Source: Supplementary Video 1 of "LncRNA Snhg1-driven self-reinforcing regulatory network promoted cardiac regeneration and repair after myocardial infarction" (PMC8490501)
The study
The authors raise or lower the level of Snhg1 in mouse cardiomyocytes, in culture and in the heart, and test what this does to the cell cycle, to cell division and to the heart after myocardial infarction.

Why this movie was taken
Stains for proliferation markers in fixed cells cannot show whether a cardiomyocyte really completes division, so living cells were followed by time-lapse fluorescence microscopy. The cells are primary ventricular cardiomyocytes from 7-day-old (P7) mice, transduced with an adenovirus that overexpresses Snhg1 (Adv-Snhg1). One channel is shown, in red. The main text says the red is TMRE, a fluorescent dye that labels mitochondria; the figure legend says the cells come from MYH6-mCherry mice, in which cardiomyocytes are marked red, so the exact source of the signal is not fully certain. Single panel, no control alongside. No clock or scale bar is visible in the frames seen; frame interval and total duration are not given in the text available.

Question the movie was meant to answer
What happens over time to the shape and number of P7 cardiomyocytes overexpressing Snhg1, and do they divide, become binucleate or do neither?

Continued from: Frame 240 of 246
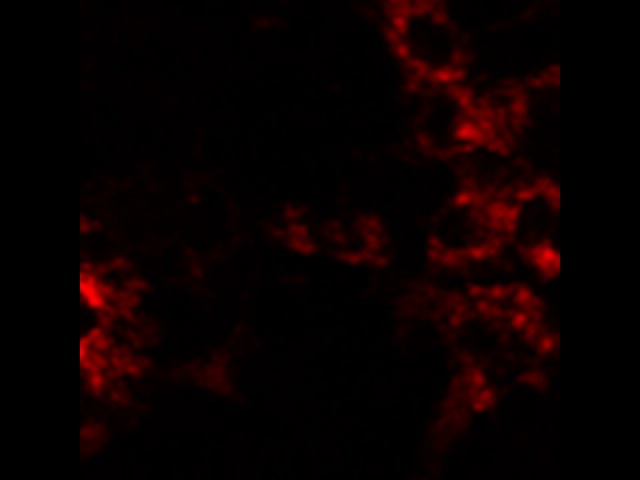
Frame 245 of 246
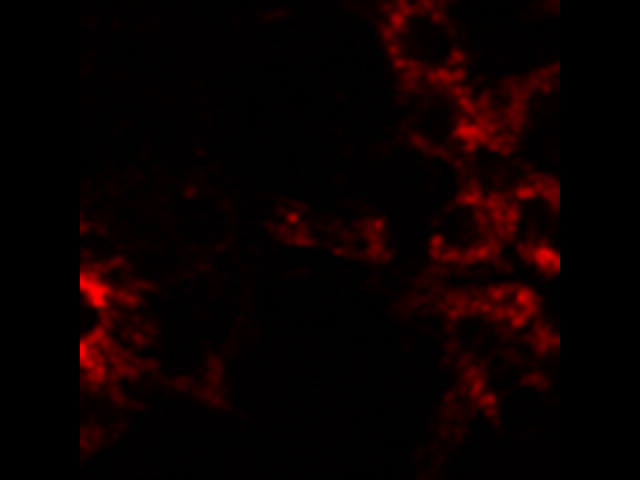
The two presumed daughter cardiomyocytes end the movie separate, each holding an interphase-like layout. The inner one keeps mitochondria around one dark oval, and the gap carries no visible bridge. In the outer one, grains along the lower side still join the two clumps around a partly filled centre, so they probably belong to one cell, though its nucleus is less clear here than when the ring was closed. Regression into one binucleate cell is therefore unlikely, but abscission remains unproven without a membrane or midbody marker.

The field-edge cardiomyocyte keeps its thin process and fan-shaped end, with grains strung along the link, so this is a maintained protrusion, probably part of routine spreading. The arch cell's lower rim becomes a slanted strand, and the topmost cell keeps its ring; neither furrows.

Overall, one P7 cardiomyocyte probably divided in two while staying attached, one faint and probably non-muscle cell beneath it rounded and divided at the same time, and the other followed cardiomyocytes only remodelled. With no control, this movie alone cannot credit Snhg1 with either division.

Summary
P7 mouse cardiomyocytes are leaving the cell cycle, and many copy and split their nuclei without dividing. Here, mitochondria-like grains outline the cytoplasm, and dark voids probably mark nuclei. Through frames 1–106 the cardiomyocytes stay attached, extending and withdrawing processes and regrouping mitochondria. One long-armed cell keeps a single nucleus-sized void throughout; its rim brightens and dims, probably with focus, but remains traceable. By frame 128 dense grains surround this void. By frame 137 the arm has thinned to a thread and grains fill the void, consistent with nuclear envelope breakdown. In the next new image, near frame 139, two voids appear, and by frame 147 a cleft deepens between them, as expected of chromosome separation followed by a contractile furrow. The bridge loses its signal by frame 154. A thin strand rejoins the two bodies by frame 182 but is gone soon after, and the gap is wider at the end. Beneath this cell, a faint, flat cell rounds up (frames 134–137), elongates and splits into two spreading daughters (frames 139–158). The other followed cardiomyocytes only remodel. Actomyosin tension, adhesion turnover and microtubule transport probably drive these shape changes, but none was labelled. The 246 frames hold only about 103 distinct images, each repeated two or three times, and real time is unknown.

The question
The movie answers partly. One cardiomyocyte probably divided into two: one presumed nucleus through frame 128, a filled nuclear space by frame 137, two voids and a cleft by frame 147, and two lasting bodies from frame 154 to 245. The strand at frame 182 did not widen, so regression into one binucleate cell is unlikely. Abscission is unproven, and two overlapping cells separating, with focal change, is not fully excluded because membranes and chromatin were never labelled. The second division, in the faint cell, is clearer in form but probably not in a cardiomyocyte, so it should not be counted as one; if the red is TMRE, non-muscle cells are visible too. No other followed cardiomyocyte visibly divided; their nuclear number cannot be read, so binucleation elsewhere is not excluded. Drift across the borders prevents a reliable count. Without a control, neither division can be attributed to Snhg1.

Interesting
First, two neighbours divided almost in step but in different styles: the faint cell became a nearly circular ring, whereas the cardiomyocyte stayed flat and angular (frames 128–161). Stem-cell-derived human cardiomyocytes in mitosis are reported to roll up as their sarcomeres break down (PMC8880351), so residual myofibrils or strong adhesions might have resisted rounding here. Neonatal cardiomyocytes on rigid surfaces spread more and tend toward binucleation (PMC4558647), so substrate stiffness is worth varying. Confidence is moderate; imaging labelled sarcomeres, membrane and chromatin in three dimensions, with a lineage marker, would test it.

Second, the presumed daughters look unequal: the inner keeps a mitochondrial ring around a void, while the outer is sparse for long periods (frames 173–221) before showing a ring around a void of its own (frames 224–235). That ring makes a fragment without a nucleus less likely, but unequal inheritance of mitochondria remains possible. Confidence is low because focus varies. Nuclear labelling, whole-cell volumes and a potential-independent mitochondrial marker alongside TMRE would separate these.

Third, mitochondria gathered around the presumed nucleus as the arm emptied, before the void was lost (frames 106–137). Perinuclear gathering might precede mitosis, or simply follow retraction. Confidence is low from one cell. Aligning many divisions to a cell-cycle reporter such as FUCCI, and disturbing microtubule motors, would test it.

